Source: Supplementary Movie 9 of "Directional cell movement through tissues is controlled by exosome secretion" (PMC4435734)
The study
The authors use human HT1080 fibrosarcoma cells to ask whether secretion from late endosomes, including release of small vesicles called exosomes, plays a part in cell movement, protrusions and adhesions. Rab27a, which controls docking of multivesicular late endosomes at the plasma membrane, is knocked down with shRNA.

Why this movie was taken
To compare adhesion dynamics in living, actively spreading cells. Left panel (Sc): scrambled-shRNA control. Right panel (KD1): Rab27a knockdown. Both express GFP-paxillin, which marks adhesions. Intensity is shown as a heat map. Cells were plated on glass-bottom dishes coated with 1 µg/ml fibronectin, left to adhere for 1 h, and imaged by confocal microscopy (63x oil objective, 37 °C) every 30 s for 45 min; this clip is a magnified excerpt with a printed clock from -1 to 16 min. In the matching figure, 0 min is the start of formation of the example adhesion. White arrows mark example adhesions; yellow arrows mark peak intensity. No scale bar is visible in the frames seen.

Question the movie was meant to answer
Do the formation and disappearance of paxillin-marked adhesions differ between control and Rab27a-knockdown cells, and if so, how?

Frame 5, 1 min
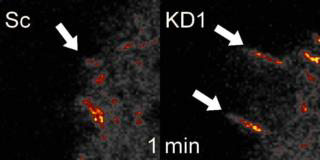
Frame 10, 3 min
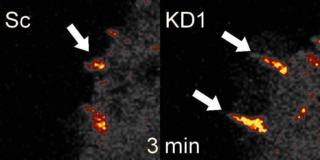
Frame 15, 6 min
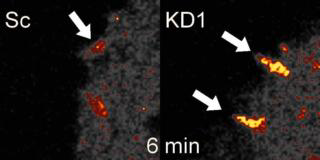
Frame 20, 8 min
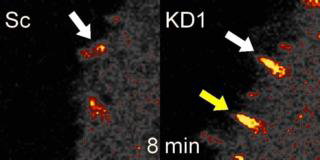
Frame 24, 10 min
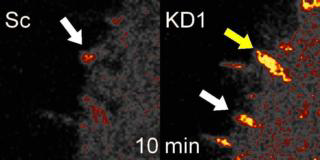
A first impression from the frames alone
Later peaks in the knockdown examples follow quick early assembly and a long paxillin-rich phase. Seen: the marked peak is at frame 14 in the control, frame 20 for the lower knockdown adhesion and frame 24 for the upper. Both knockdown adhesions are already large by frames 10-12. The lower then holds a plateau, while the upper broadens and lengthens. The control gains and loses paxillin repeatedly and never builds an equally large patch. Inference: the knockdown effect in these examples may lie in a delayed switch from maintenance to release, not in slow recruitment. An assembly rate taken only from start-to-peak time would miss this. Heat-map saturation and single examples are the main limits.

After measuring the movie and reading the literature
Late-peaking adhesions also occur without the knockdown
Two example adhesions in one knockdown cell brighten quickly and then persist, but four of five tracked adhesions in one exosome-releasing cell also peak late, part of the brightness plateau is display clipping, and the study's pooled data still show slower assembly, so a delayed release is not supported.

The direct test of this idea, phase durations from unsaturated, size-matched adhesions, cannot be made from these movies. There is one knockdown cell, with four births to follow, and one control.

Cells grip surfaces through adhesions that gather paxillin, mature, hold and come apart. The paper says cells lacking Rab27a, which release fewer exosomes, assemble adhesions more slowly. The first reader saw knockdown adhesions that are large early and then linger, and proposed that letting go, not recruitment, is delayed.

Seen: both arrowed knockdown adhesions gain paxillin at least as fast as the single arrowed control and stay above 80% of maximum longer, 5.5 and 5.5 versus 3.5 minutes by summed signal. The upper one grows until frame 24. But the lower one's marked peak exists only in raw brightness; its background-subtracted sum peaks at frame 13. Two of two unarrowed knockdown births lack the pattern, and an unarrowed control adhesion in the same panel is also large and lasting, though dimmer.

Two tests bear on the interpretation. First, Movie 8 shows a cell releasing exosomes. Four of five tracked births peak at eight minutes or later, though half-maximum brightness comes within 2.5 minutes in all five; a narrower window weakens this to three of five by sum, and one birth then needs 5 minutes to half-maximum. So late peaks do not require knockdown. Against me, summed signal in Movie 8 takes 3.5-9 minutes to reach 80%, so none is as abrupt as the lower knockdown adhesion at 2.5 minutes. That movie also uses TIRF and another tag. Second, clipping Movie 8 to somewhat similar or greater saturation (20-36% of area, against 15-25%) stretched the brightness plateau in four of four adhesions, for example from 7 to 12.5 minutes, while the summed signal changed little in three. The plateau in the lower knockdown adhesion, whose brightest pixels sit at the display ceiling for about fifteen frames, is therefore partly display.

The pooled data, from more than 30 adhesions, show lower assembly rates in both knockdowns and unchanged disassembly. That is the refutation the reader named. The reader's complaint about start-to-peak rates fits the legend, but Methods name the Focal Adhesion Analysis Server, whose developers fit assembly slopes apart from a stable phase; that the server applied the same fit is inferred.

Judgement: ordinary maturation in a hand-picked, clipped set (about 0.7). Why the two arrowed adhesions hold longer is untested. A longer stable phase alongside slower assembly stays possible (about 0.1). The rise-hold-fall analysis was already in print (PMC3136503).

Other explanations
1) Reader: knockdown delays the switch from maintenance to release, recruitment normal. FOR: 2 of 2 arrowed KD adhesions rise early and hold longer than 1 control; longer KD lifetime with equal disassembly rate. AGAINST: pooled assembly rate lower in KD1 and KD2, the reader's own refutation; 2 of 4 KD births lack the pattern; late peaks without knockdown in 4 of 5. Test needed (FRAP, phase fits on raw stacks): not possible here. About 0.1.
2) Authors: slower assembly on average. FOR: >30 adhesions for assembly, 3-8 cells per condition. AGAINST in this movie: 2 of 2 arrowed KD adhesions start fast, and KD lower is at 80% of its sum by 2.5-3.5 min. As a population statement about 0.75, compatible with the best explanation; as a description of KD lower about 0.2.
3) Size or selection: larger adhesions last longer. FOR: 484 and 577 versus 291 px; a large control adhesion persists. AGAINST: only 3 arrowed adhesions; not size-matched. About 0.6 as a contributor.
4) Display artefact alone. FOR: clipping test, rising KD cytoplasm. AGAINST: KD upper's area and subtracted sum grow to frame 24, and sum-based hold is less sensitive to clipping in 3 of 4. About 0.1 as sole cause.

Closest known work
Nearest: PMC3136503 (opened, passages). Same: paxillin adhesions split into log-linear assembly, stable and log-linear disassembly phases with phase lengths compared between genotypes (S178A lives longer, longer assembly, unchanged stability). Differs: NIH 3T3, TIRF, no exosome manipulation. What is left as new: only an untested possibility that Rab27a loss lengthens the stable phase.
PMC4435734 (source, opened): same adhesions; late peaks, slower assembly, longer lifetime; no plateau reported.
PMC3752736 (opened, passages): the web server; outputs assembly and disassembly rates.
PMC7190671 (opened, passages): vesicle fusion precedes adhesion formation by 1-2 min; no phase analysis in passages read.
PMC12803517 (opened, passages): exosomes and filopodia formation; Hrs loss shortens filopodia lifetime; not paxillin phases.

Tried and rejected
Three-phase fits on decoded traces: swung with the measure (KD lower stable phase 0-20 frames). Ratio to cytoplasm: biased early by rising KD cytoplasm. Threshold-based KD net values after about frame 26 jump with speckled cytoplasm, which also weakens the late traces of the two unarrowed KD births. Automatic onset for the unarrowed KD left adhesion is unreliable, so frame values are quoted instead. Stronger clipping of Movie 8 (52-88% saturated) exceeds KD saturation and is not used. Movie 5: too short. Eight literature searches gave no paper, among titles and openings, on a longer paxillin stable phase after Rab27a loss.

